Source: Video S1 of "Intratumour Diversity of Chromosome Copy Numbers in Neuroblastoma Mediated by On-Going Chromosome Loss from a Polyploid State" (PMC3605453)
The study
The authors use SNP arrays, FISH, scoring of mitotic figures, single-cell cloning, live imaging and computer simulations to ask how much chromosome number varies between cells of the same neuroblastoma, and how this variation could arise.

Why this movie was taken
It is part of the live observation of growing GI-MEN cells, an established human neuroblastoma line. No drug treatment or genetic manipulation is described for this experiment. It is a single field in phase contrast (greyscale), with no fluorescent marker, so chromosomes are not labelled. The methods give 5 min between frames, and the figure legend gives 48 h 35 min of total monitoring. The file has 564 frames, so the real interval between distinct images is uncertain (about 10 min if the whole session is included). No clock, scale bar or labels are visible in the frames supplied.

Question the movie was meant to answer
How do individual cells behave before, during and after mitosis, and how do they interact with neighbouring cells?

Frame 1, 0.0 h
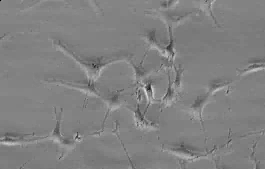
These are GI-MEN cells, a human neuroblastoma line from the sympathetic neural-crest lineage, growing attached to the dish. In adherent cells like these, actin and focal adhesions hold the body flat during interphase, while microtubules support the long processes. At mitotic entry most adhesions loosen and the actomyosin cortex stiffens, so the cell rounds up and turns phase-bright. The spindle then separates the chromosomes, a contractile ring cleaves the cell, and the daughters respread. Chromosome number can change if segregation is unequal, if a spindle has more than two poles, if cytokinesis fails or if cells fuse. Chromosomes are unlabelled here, so the movie can test only the visible side of this: rounding, number of daughters, separation, and contact with neighbours.

At the start the culture is sparse and apparently in interphase. Most cells are flat and bipolar or multipolar, drawn out into thin processes, and none shows the clear bright sphere of a mitotic cell. In the central group, processes reach neighbouring bodies and form a loose network, though phase contrast cannot tell touching or overlapping membranes from shared cytoplasm. One narrow cell there has strongly contrasted edges, so it is probably thicker and less spread; it could be retracting, migrating or starting to round, and a single frame cannot decide. Open space around the cells leaves room to migrate and divide.

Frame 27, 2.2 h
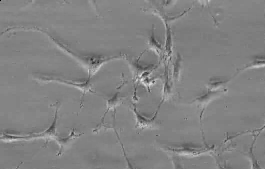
The narrow central cell has gone through mitosis, which settles the earlier doubt: it was beginning to round up. By 0.3 h it had become a compact, phase-bright sphere with a thin process remnant below, as expected when adhesions are dismantled and cortical tension rises. It stayed round through 1.1 h, probably while the spindle attached and aligned the chromosomes, then by 1.5 h had pinched into two bright lobes, placing anaphase and furrowing between those times. Only two lobes are visible, which favours a bipolar division but says nothing about whether the chromosomes were shared equally.

By 1.9 h the lobes lie together as one elongated mass, and now it is flattening and putting out short protrusions, so adhesion is being rebuilt. Daughters pressed together or still joined by a midbody would look like this, but so would furrow regression, so two separate cells are not yet confirmed.

Neighbours stay spread and keep remodelling; the large multipolar cell has extended a long process outward.

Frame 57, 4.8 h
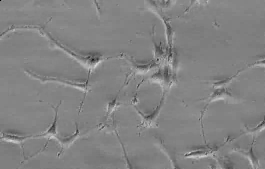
The post-mitotic cell has finished its bright phase and re-entered spread interphase shape, mostly between 2.7 and 4.0 h. It is a compact, refractile spindle at 2.7 h, then dims and widens along the neighbouring elongated cells until it is a flat body against them, as expected when cortical tension falls and integrin adhesions reform. Only one newly spread body can be followed with confidence. The flat cell just above was already there at 2.2 h, so it is not an obvious second daughter. The other daughter may lie hidden in the crowded junction, or cytokinesis may have failed; fusion with a neighbour is also possible, but phase contrast cannot show shared cytoplasm.

The small cell to the left has lengthened a process toward this cluster, so the contact network is being rebuilt around it. Near the lower edge of the field, a long cell has withdrawn one end and become shorter and more refractile, which could be tail retraction during migration or early rounding.

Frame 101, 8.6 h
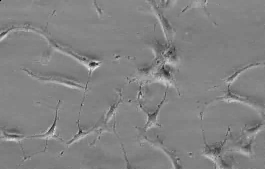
No cell visibly divides in this interval; the interphase cells are migrating and exchanging contacts. The large multipolar cell loses its link to the central cluster: its thin process detaches near the body by about 6.1 h, and the rest breaks into beads left between them by 8.0 h. That fits contraction pulling a thin process off weakening adhesions, leaving membrane remnants. Its body is now more compact and refractile, possibly early rounding or just retraction.

The small cell to the left also loses its process toward the cluster by about 6.7 h, then extends a new one, so these contacts are reversible, which argues against stable fusion here. Below the cluster, the V-shaped cell gathers into a Y, and its left arm again reaches the cluster. Cluster cells spread broad, thin margins, but the second daughter remains unresolved.

The refractile long cell near the lower edge flattened and became multipolar, so it was not entering mitosis.

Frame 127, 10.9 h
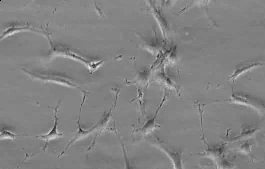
A second cell, in the lower right of the central cluster, goes through mitosis. It rounds up by 9.0 h and remains a compact, phase-bright sphere through 9.8 h, as expected when cortical tension rises and adhesions loosen. By 10.1 h it has become two adjoining bright lobes, so anaphase and furrowing probably fall between those times. By 10.5 h the lobes have drawn apart into elongated bodies, and by 10.9 h they are flattening and branching. This favours bipolar division, though the upper daughter's boundary is lost among its neighbours and chromosome shares remain unknown. Respreading is faster than after the first division, perhaps helped by adhesion that was never fully lost.

The Y-shaped cell's right arm stays at or near the dividing cell throughout, while its left arm thins and loses its clear link to the cluster. The large multipolar cell stays compact without rounding, so mitotic entry is not supported. Its descending link breaks, and the lower partner's process now meets the adjacent elongated cell, another reversible contact rather than evidence of fusion.

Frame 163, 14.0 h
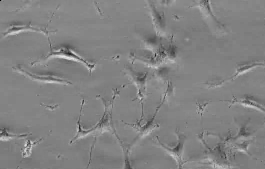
The small three-armed cell at lower left rounds up and probably begins to divide, and this is the main event. It is still spread at 11.9 h but a compact, phase-bright sphere by 12.4 h, having let go of most of its arms. While it is round, the cell at the left edge extends a process that touches it from about 13.1 to 13.5 h; the sphere shifts toward that neighbour and then slips below the process, as a weakly anchored cell might if it were pulled. It stays compact until 13.9 h, then by 14.0 h, within about five minutes, becomes an elongated, rough, bright mass with a short process. Such an abrupt change after about 1.5 h as a sphere fits anaphase with blebbing of the surface, but no two clear lobes appear yet. Failed cytokinesis or blebbing cell death remain possible, so I would not count daughters yet.

Its upper arm stays behind as a separate fragment that changes from a rod into a thin crescent, so severed processes probably keep some working cytoskeleton for a while.

The Y-shaped cell swaps partners: its lower process leaves the elongated cell below, which becomes branched, and by 13.5 h reaches another cell's descending process. The link between the upper elongated cell and its lower partner breaks by 12.4 h, so contacts remain reversible. The second division's daughters flatten further and can no longer be separated reliably from the cluster.

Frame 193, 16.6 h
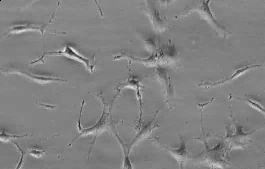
The rounded lower-left cell completes what looks like a bipolar division, which argues against the blebbing death I left open. Its rough mass resolves into two dark-centred lobes by 14.2 h, and by 14.6 h one lobe has opened into a thin, curved, flat body while the other is still a bright ball beside it. The two daughters therefore respread at very different speeds, perhaps because one regained adhesion first. The curved daughter grows arms and its thicker part shifts toward the lower edge of the field; the other flattens into a small spindle by 16.6 h. A fine bridge joins them from about 15.2 h and is faint or parted by 16.6 h; a midbody or renewed contact would look alike, and chromosome shares are unseen.

A flat cell just under the cluster, above the Y-shaped cell, pulls in its broad upper margin, leaving a thin link to the cluster. Its left arm bridges to the multi-armed cell at lower left by about 15.3 h, while its body turns compact and refractile. Its process descending to the Y-shaped cell thickens, probably as contractility shifts cytoplasm into it. That body is under tension but not rounded, so mitosis is unsupported.

To its right, the Y-shaped cell's long right arm thins and parts from the body below the cluster by 16.6 h. The two upper-left cells also lose their link, so contacts remain transient.

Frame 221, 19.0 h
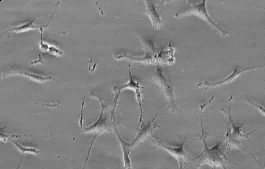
Two cells enter mitosis and both split in two. The compact, refractile upper-left cell left of the cluster starts rounding by 17.0 h and is a phase-bright sphere by 17.3 h, shifted toward its remaining left process, probably pulled by that anchorage as the right side releases. The right process tip stays behind as a V-shaped remnant. The cell stays round through 18.1 h, then shows two equal-looking lobes joined by a narrow neck by 18.5 h, so anaphase and furrowing fall between those times. By 19.0 h the lobes lengthen along the same axis, the one facing the cluster tapering as it respreads. This favours bipolar division, though abscission is unproven.

A cell at the cluster's right edge rounds up by 17.3 h, stays a sphere through 18.6 h, and has two dark-centred lobes by 18.7 h. They move apart into two bodies by 19.0 h, each with its own dark centre, again favouring a bipolar division.

At lower left, the two daughters touch again: the spindle-shaped one meets the curved one's arm, while the curved daughter's thicker part passes out of the lower edge of the field by about 17.4 h and leaves thin arms behind. Their shared outline shows sister contact, and fusion cannot be excluded. Lower right, a thin process breaks and leaves its tip behind.

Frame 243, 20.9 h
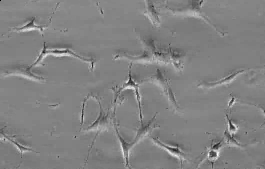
The newly divided upper-left pair respreads without its daughters visibly drifting apart, so completed separation stays unproven. At 19.4 h a compact body sits at the corner by the old left anchorage and a spindle-shaped one points toward the cluster, with a neck between them, and they stay distinct until about 20.0 h. The corner body then flattens into the left arm, and by 20.9 h no boundary is visible in one narrow outline. Sisters lying tightly together, a persistent midbody or late furrow regression would all fit; the last would leave a binucleate or tetraploid cell, but nuclei are not resolved. The right arm reaches the V-shaped remnant by 20.0 h, so the old anchorage point is regained; in other cells daughters respread along retraction fibres to reoccupy the mother's footprint (PMC7614879). The left arm meets the elongated cell below by 20.6 h.

At lower right, the severed process tip rejoins its parent by 19.4 h and meets a neighbour's arched process by 20.0 h. It is then pulled toward that neighbour by 20.6 h, probably as contractility outweighs its adhesion. By 20.9 h its parent has a compact, phase-bright body, probably mitotic rounding, and the neighbour is drawn in too.

At the cluster's right edge both daughters respread: by 19.5 h one is a dark, branched body and the other has put out a long process away from the cluster, and by 20.9 h both have flattened into its margin.

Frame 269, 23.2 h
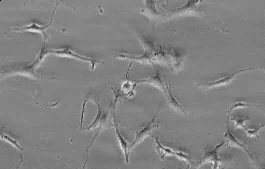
Three lower-right cells divide within about 40 minutes. The lowest, already a sphere, splits first: it has two lobes by 21.4 h, one of which sinks into a flat body by 22.0 h while the other stays bright longer at the edge of the field, after which their boundary is lost. The cell beneath the arched process is a phase-bright sphere by 21.2 h and has two lobes by 22.0 h; the daughters draw apart and are spreading as separate bodies, still linked by a thin neck, by 23.2 h. The branched cell rounds by 21.6 h, splits into two lobes by 22.1 h, then stretches into a two-bodied chain. All three favour bipolar division, though the connections may be midbodies or mere contact. Shared timing could reflect sister cells or chance.

Below the cluster, the tense body rounds up by 23.0 h, so mitotic entry, unsupported earlier, becomes likely. Its descending process lets go of the cell below, shortens from 22.0 h and collapses into a small bright sphere against the body by 22.8 h. That pair is therefore probably a cell and its retracted process, not two unequal daughters.

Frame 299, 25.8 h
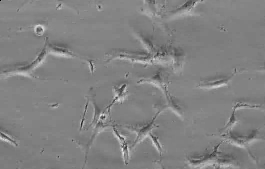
Two more cells near the cluster go through mitosis. The tense body below the cluster lengthens by 24.5 h, about 1.5 h after rounding, and has two lobes by 24.7 h, favouring bipolar division; after about 25.2 h it flattens into one irregular mass, so separate daughters are unproven. Its small companion sphere leaves before the split, by 24.2 h, and lodges by the V-shaped neighbour, which supports a retracted process or fragment rather than a daughter. It probably moved by adhering to the neighbouring cell's process as that tightened.

That long neighbouring cell is itself a sphere by 24.7 h, lengthens at 25.3 h and has two lobes with a waist by 25.4 to 25.5 h, so this was a short mitosis rather than mere contraction. By 25.8 h both parts are stretched and spreading end to end, one toward the junction and one toward the lower edge. A piece of its thinned process seems to stay with the cell above, so cytoplasm might pass between neighbours, though contact alone would look the same.

At lower right, the two-bodied chain parts by about 23.8 h, confirming two separate cells and making the link a temporary bridge. At upper left, another cell rounds by 24.9 h, leaving process remnants, and is still spherical at 25.8 h, probably in mitosis.

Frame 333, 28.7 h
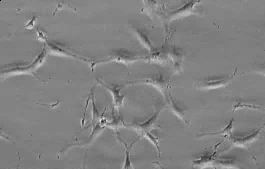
The rounded upper-left cell completes mitosis and produces two clearly separate daughters. It takes about 2.8 h from full rounding to two lobes, against roughly 0.5 to 1.6 h in the earlier divisions. This could mean that chromosome attachment was slow to satisfy the spindle checkpoint, though chromosomes are unseen. Two lobes appear by 27.6 h, favouring bipolar division; the bodies are apart by 28.7 h, one against the neighbouring elongated cell.

Below the cluster, the post-mitotic cell respreads. It touches the cluster cell's process by about 27.2 h, then replaces its beaded strand with broader lower processes and extends a new upper arm, closing a ring of contacts. It still shows only one body, so failed cytokinesis remains possible. The link between the long neighbour's two parts thins to a thread by about 27.3 h; the upper part spreads into the junction as the lower body shifts away on thin arms, so these are probably its two daughters.

The cluster's left cell reaches the V-shaped remnant by 27.2 h. At lower right, a cell withdraws from its arched process by 28.7 h, staying joined to it only by a fine thread.

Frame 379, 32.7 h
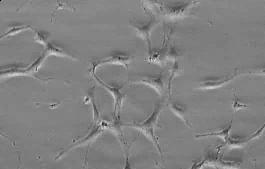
No cell visibly rounds for mitosis in this interval; interphase cells instead rearrange their contacts. The separated upper-left daughters respread independently: the outer one lengthens from 29.4 h and moves away, then its process meets its sister again by 32.7 h, so sisters can regain contact after separating without this showing fusion.

The cluster's left cell changes partners. The V-shaped remnant at its tip meets the upper arm of the post-mitotic cell below by 29.4 h; the upper-left cell lets go around 30.0 h, and the link to the cluster parts by 31.4 h. The remnant now looks like part of this cell's curved end, so one cell may have taken over another's abandoned process, though adhesion alone would look alike.

At lower left, a long process collapses into a small bright sphere between 30.7 and 31.4 h, probably because its lower adhesion failed under tension. The arched process at right lets go of the edge of the field by about 30 h, loses its thread to the withdrawn cell near 31.2 h, and shrinks more slowly into a branched fragment, so cell-free pieces can probably still contract. By 32.7 h that cell again extends a faint thread to it.

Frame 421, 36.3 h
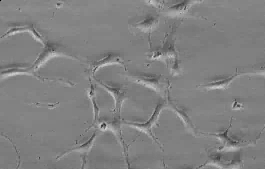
No cell rounds for mitosis or visibly divides in this interval; the interphase cells lengthen their processes and re-form a wider contact network. The cluster's left cell gains most. A process from the group below reaches its bend by about 33.9 h, and the small refractile sphere beside that process then comes to lie on it and shrinks. It may be a cell fragment being flattened or resorbed, though uptake is not shown. The upper-left cell that let go around 30.0 h touches the same bend again from about 35.2 h, so a lost partner can be regained.

Other contacts fail sooner. The left cell's fine descending process meets its right-hand neighbour at 34.5 to 35.7 h, then withdraws. The cluster's long descending process breaks by 36.3 h, leaving a stub on the junction below, probably as contraction outpulls a thinned shaft. The small cell beyond this junction stretches instead and bridges to the lower-right group from 33.9 h. Nearby, the severed arched fragment compacts while the branched cell's thread to it parts by 33.7 h, rejoins by about 35.0 h and parts again by 36.3 h. These links fit adhesion and traction; exchange of cytoplasm remains unproven.

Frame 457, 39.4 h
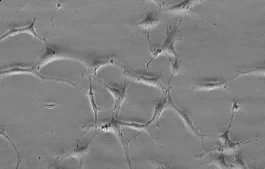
No cell rounds for mitosis or visibly divides; the interphase cells keep exchanging adhesions. The cluster's left cell rejoins its right-hand neighbour around 36.8 to 37.3 h and stays connected or very close, while the upper-left cell broadens its contact at the bend until the two look like one arch by 39.4 h. Fusion is possible, but closely apposed margins would look the same. Traction toward this arch may explain why the contacts below weaken: the narrow process leaves the bend, and the neighbouring triangular cell's left arm thins as it extends a new right arm.

At right, the abandoned compact fragment becomes a bridge. By 38.9 h processes from the elongated cell above and the branched cell below both reach it, so severed remnants can serve as adhesive targets; uptake is unproven. The cluster's broken descending link also seems re-formed by 39.4 h.

At lower left, a cell withdraws its long arm and compacts. On the group below the cluster, the refractile sphere breaks into granules, probably a fragment degrading.

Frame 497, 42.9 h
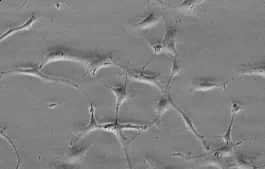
No cell rounds for mitosis or visibly divides; interphase cells keep redistributing traction, and several links fail. The narrow process from the group below still reaches or nearly reaches the arch by a fine thread at 41.2 h, loses it by 41.3 h, and then shortens more slowly to a beaded stub by 42.9 h. The sudden loss suggests a tip adhesion gave way under actomyosin tension, and the slow shortening fits retraction of the freed shaft. The same group meanwhile spreads a broader arm toward the lower-left cell, so it may be shifting its anchorage. The triangular cell's paired lower strands narrow to one stalk, and its left arm fades.

Above, the outermost left cell lets go of the arch by 40.5 h and becomes a slim spindle. The arch's two parts share a broad, continuous margin, compatible with either fusion or close overlap.

New contacts also form: the branched cell above the cluster extends a fine process that reaches the elongated cluster cell by about 41.8 h, and the long descending process reaches the lower-right group. At right, the remnant loses its upper partner but stays on the lower one, so that bridge was temporary.

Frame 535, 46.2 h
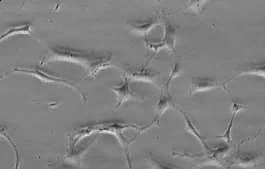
No cell rounds for mitosis or visibly divides; the cells swap old anchorages for new ones. The triangular cell's stalk to the group below thins from 43.3 h and parts by about 43.8 h, leaving a short spike on the group that shrinks by 45.0 h. Meanwhile, that group absorbs its upright stub by 43.4 h and thickens its arm to the lower-left cell into an arch, which supports the shift of anchorage suggested earlier. Pull toward that side may have helped break the stalk.

Above the cluster, the branched cell and its left neighbour spread their margins toward each other and by about 45.0 h fully enclose a cell-free gap. Each probably spreads lamellae along the other's edge, though fusion would look the same.

The outermost left cell reaches the large arch again by a fine thread by about 45.6 h. At the same time a second fine thread, from the arch's middle, touches the curved process of the elongated cell below and then thins, while that cell parts from the arch's left foot by 46.2 h. At right, the remnant regains its upper partner, so even that failed bridge was reversible.

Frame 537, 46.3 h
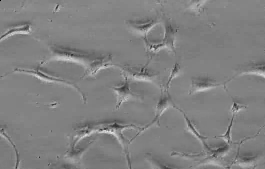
No cell rounds for mitosis or visibly divides, and the network keeps almost the same shape over these few minutes, as expected when bodies held by adhesions move slowly and only thin processes change quickly. At the arch's left foot, the fine process again reaches, or nearly reaches, the elongated cell below. The parting I noted at 46.2 h may therefore have been only a brief loss of tip adhesion. Farther along the arch, the thin thread pointing toward that same cell's curved process shortens, probably by retracting.

At lower right, the branching process beside the branched cell now seems to touch its margin, probably a new protrusion that has found an adhesive edge. Just above, the thread between the remnant and its upper partner looks fainter, but a break is not established. None of these contacts shows shared cytoplasm, so fusion remains unproven.

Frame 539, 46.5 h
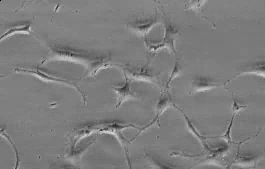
No cell rounds for mitosis or visibly divides, and the bodies hardly move; the fine processes do the work, breaking some links and making at least one. At right, the thread I called faint at 46.3 h now parts, leaving a hooked tip on the upper cell's side and a short upright process on the remnant. The elongated cell beside that hook pulls in its far margin and leaves a small speck behind, so its adhesions there are probably releasing as it contracts.

Just below, the descending elongated cell and the branched cell's upright arm send short processes toward each other, and by 46.5 h these form one continuous thin strand. Such a tip-to-tip meeting probably comes from actin-driven extension followed by adhesion; it does not show shared cytoplasm.

At far left, the curved cell loses its thin outer link. The arch's fine thread, which I had as retracting, lengthens slightly again, so it is probably probing rather than withdrawing.

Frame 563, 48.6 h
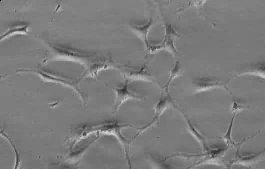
No cell rounds for mitosis or visibly divides before monitoring ends; the interphase cells keep exchanging adhesions. The large arch reaches the elongated cell below with its probing thread by about 46.6 h and keeps that contact, and soon afterwards its left foot, joined to the same cell until about 46.9 h, withdraws to a beaded tip. The thread was therefore searching and found an anchorage before the old one let go; shifted traction may have helped release it.

The group below the cluster loses its right-hand process's clear link to the junction cell around 47.2 h, while that cell's descending process meets the group's right leg. The triangular cell lengthens its lower stalk and right arm. The group raises a small spike toward the stalk, so their broken contact may be re-forming, though a gap seems to remain.

At right, the hooked process again extends toward the remnant, while the new strand below fades. This turnover favours reversible adhesion over fusion here, without excluding fusion elsewhere.

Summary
GI-MEN cells spread by adhesion and pull on one another through thin processes. To divide, they release most adhesions, round up under cortical tension, split and respread. Eleven cells in this field round up and then show two lobes. The first did so by 1.5 h, the second at about 10.1 h and a lower-left cell by 14.2 h. An upper-left cell and one at the cluster's right edge followed at 18.5 to 18.7 h, three lower-right cells at 21.4 to 22.1 h, the cell below the cluster at 24.7 h, its long neighbour at 25.4 h and another upper-left cell at 27.6 h. No split into more than two lobes was seen. From 28.7 h to 48.6 h no division was visible; the cells stretched, broke links and made new ones. The sparse culture became a wider network, probably maintained by actomyosin traction and adhesion turnover. All times come from frame numbers; every frame differs from the one before, which fits steps of about 5 min.

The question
The movie answers this partly. Behaviour around mitosis is clear: processes retract or are left behind, cells round, form two lobes, and respread (0.3 to 4.0, 9.0 to 10.9, 12.4 to 16.6, 17.3 to 20.9, 20.9 to 24.0 and 23.0 to 28.7 h). Separate daughters are convincing at lower left (14.6 to 16.6 h), in the lower-right chain (23.8 h) and at upper left (28.7 h), and are briefly resolved at the cluster's right edge (19.0 to 19.5 h). Neighbour contacts are mostly reversible (6.1 to 8.6 h, 40.5 to 48.6 h), and neighbours can touch a rounded cell (13.1 to 13.5 h). Pairs that end in one outline, such as the upper-left pair by 20.9 h or the cell below the cluster after 25.2 h, could reflect cytokinesis failure, fusion or overlap. Without labelled nuclei, membranes or chromosomes, the movie shows neither unequal segregation nor ploidy change.

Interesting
1. The lower-left cell left its upper arm behind by 14.0 h, and what seems to be the same fragment is still there at 48.6 h, after changing shape. It may be a long-lived, nucleus-free piece of cytoplasm, or just adherent debris. Confidence: moderate. Test: label DNA, membrane and mitochondria, and measure membrane potential.

2. Cells regain abandoned processes. The upper-left cell reached its old V-shaped remnant by 20.0 h, and a neighbouring cell's tip appeared to incorporate it by 32.7 h. In other cells, daughters respread along retraction fibres into the mother's footprint (PMC7614879), which could explain the first return but not the takeover. Remnants could mark adhesive sites or pass cytoplasm between cells. Renewed contact is fairly certain; transfer is speculative. Test: mix cells carrying two different cytoplasmic and membrane labels.

3. The upper-left cell that rounded by 24.9 h took about 2.8 h from rounding to two lobes, against roughly 0.5 to 1.6 h in the other ten divisions. Slow chromosome attachment could hold the spindle checkpoint, with a risk of missegregation. The delay is fairly certain, its cause unknown. Test: image H2B and tubulin, with and without an Mps1 inhibitor, and follow daughters by FISH.

